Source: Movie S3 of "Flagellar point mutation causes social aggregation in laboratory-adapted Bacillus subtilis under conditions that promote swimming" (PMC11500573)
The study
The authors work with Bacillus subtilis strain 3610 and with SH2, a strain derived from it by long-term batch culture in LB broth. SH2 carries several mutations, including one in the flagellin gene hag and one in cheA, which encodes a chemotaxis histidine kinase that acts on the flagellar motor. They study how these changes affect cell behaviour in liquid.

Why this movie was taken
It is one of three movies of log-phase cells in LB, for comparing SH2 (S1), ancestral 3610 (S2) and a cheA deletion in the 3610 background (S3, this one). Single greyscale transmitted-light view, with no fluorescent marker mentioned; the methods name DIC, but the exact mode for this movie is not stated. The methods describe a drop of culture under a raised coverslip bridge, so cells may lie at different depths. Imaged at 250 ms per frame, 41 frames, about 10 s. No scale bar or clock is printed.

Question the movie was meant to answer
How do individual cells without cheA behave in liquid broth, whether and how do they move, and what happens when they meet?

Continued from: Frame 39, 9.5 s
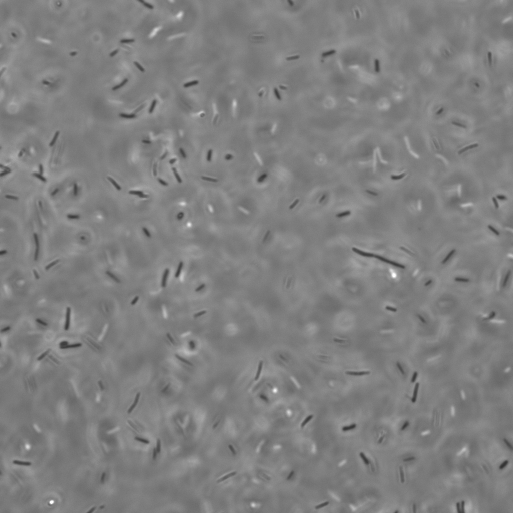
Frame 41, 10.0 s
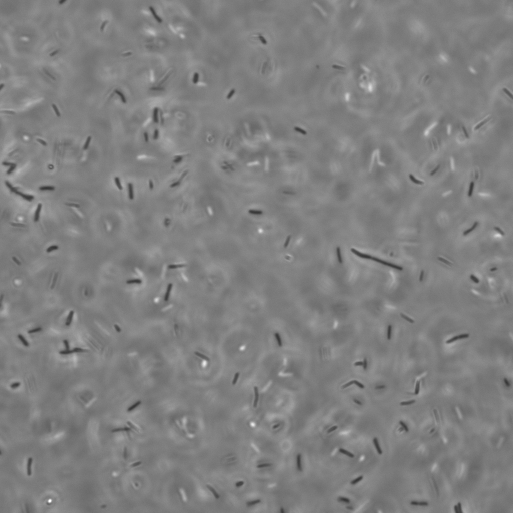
Cells without CheA are still swimming and still separating after contact as the record ends. If matched correctly, a level rod left of the large chain swings upright as it moves off in the first 250 ms, then runs along its axis for about one and a half lengths to beside the chain's upper end. The chain barely responds. Two upright rods at left-centre close into a wedge at 9.8 s but lie well apart by 10.0 s.

The bent lower-right sisters fold from nearly straight into a roof shape with little travel and stay folded, as expected of a flexible division joint under uneven thrust. The folded lower-left group keeps its place but opens an arm, and the far-left pair persists. A new T-shaped contact at lower right remains untested.

Over 10 s, losing CheA neither stops motility nor produces visible clump growth. My initial emphasis on near-constant tumbling was too strong: many cells mix runs, curves and turns, though rapid tumbling by unmatched cells remains possible.

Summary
*Bacillus subtilis* swims by turning Hag flagellin filaments with ion-driven motors. CheA normally phosphorylates CheY, favouring counterclockwise rotation and smooth runs (PMC340952), so its loss should bias motors toward clockwise rotation and tumbling. In this movie, cells remained vigorously motile throughout. By 0.5 s most had changed position, angle or depth, while several surface-held cells stayed put, arguing against bulk flow. Directed travel appeared by 1.0 to 1.5 s. Later tracks mixed straight runs, curves and turns nearly on the spot. The longest belong to long rods, probably linked sisters: one at left-centre covered about six lengths of curved path from 3.8 to 6.0 s, and an upper-right rod almost four lengths from 8.0 to 9.0 s. Meetings usually resolved quickly: knots near mid-field opened by 2.5, 5.2 and 6.2 s, and a lower-right knot by 9.5 s. The exception was an end-to-end contact at left, apparently kept from 3.8 to 4.5 s. A few structures persisted, notably the folded far-left pair, the large chain (probably unseparated sisters) and the lower-right bundle. The lower-left group kept a small core while visitors changed. Population growth or division cannot be judged over 10 s.

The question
Largely answered, within limits. Cells without CheA move actively as single rods and linked pairs, combining runs with reorientation. They repeatedly cross or touch and then part, often within 250 to 500 ms, without visible clump growth. The clearest evidence is 0.0 to 0.5 s for motility, 3.8 to 6.0 s and 8.5 to 9.0 s for sustained travel, and 6.8 to 7.0 s for separation. In the companion movies, ancestral 3610 also swims as dispersed rods but holds its heading better: of cells moving straight for two 250 ms steps, about 35 to 45% continue for a third, against about 15 to 30% here, depending on matching rules. That fits more frequent turning without CheA, though each strain is one field and focus differs. SH2 looks quite unlike either, with tight aggregates and filaments that hardly move, so losing CheA alone does not reproduce it; its *hag* or other mutations probably matter. Many "contacts" may be overlaps at different depths, and 250 ms sampling loses the fastest cells, so tumble frequency itself cannot be measured.

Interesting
Runs persist without CheA (3.8 to 6.0 s; 8.0 to 9.0 s). Motors may sometimes turn counterclockwise, or clockwise filaments may bundle. I am fairly sure of the runs but unsure of the cause. Fast three-dimensional tracking with labelled cysteine-substituted Hag, plus a *cheY* deletion, would test this.

The pivoting lower-right cell rocks about one end, beside a faint rod, from the start: it swings one way and back within 0.5 s, reverses again by 1.5 s, and still swings about that end at 7.0 s. Reversal need not mean motor switching: several motors, surface contact or the faint rod at its foot could compete. Confidence is high for the rocking, low for the mechanism. Single-motor tethered assays would separate these.

The large chain holds a bend of roughly 35 to 40° until 4.8 s, opens to about 20° by 5.8 s, and is nearly straight from 9.2 s; other pairs fold repeatedly. Division joints may flex under flagellar thrust. Flexing is likely, sisterhood probable. Membrane and wall dyes would locate septa; paralysing motors (a *motA* deletion) would test whether thrust drives it.

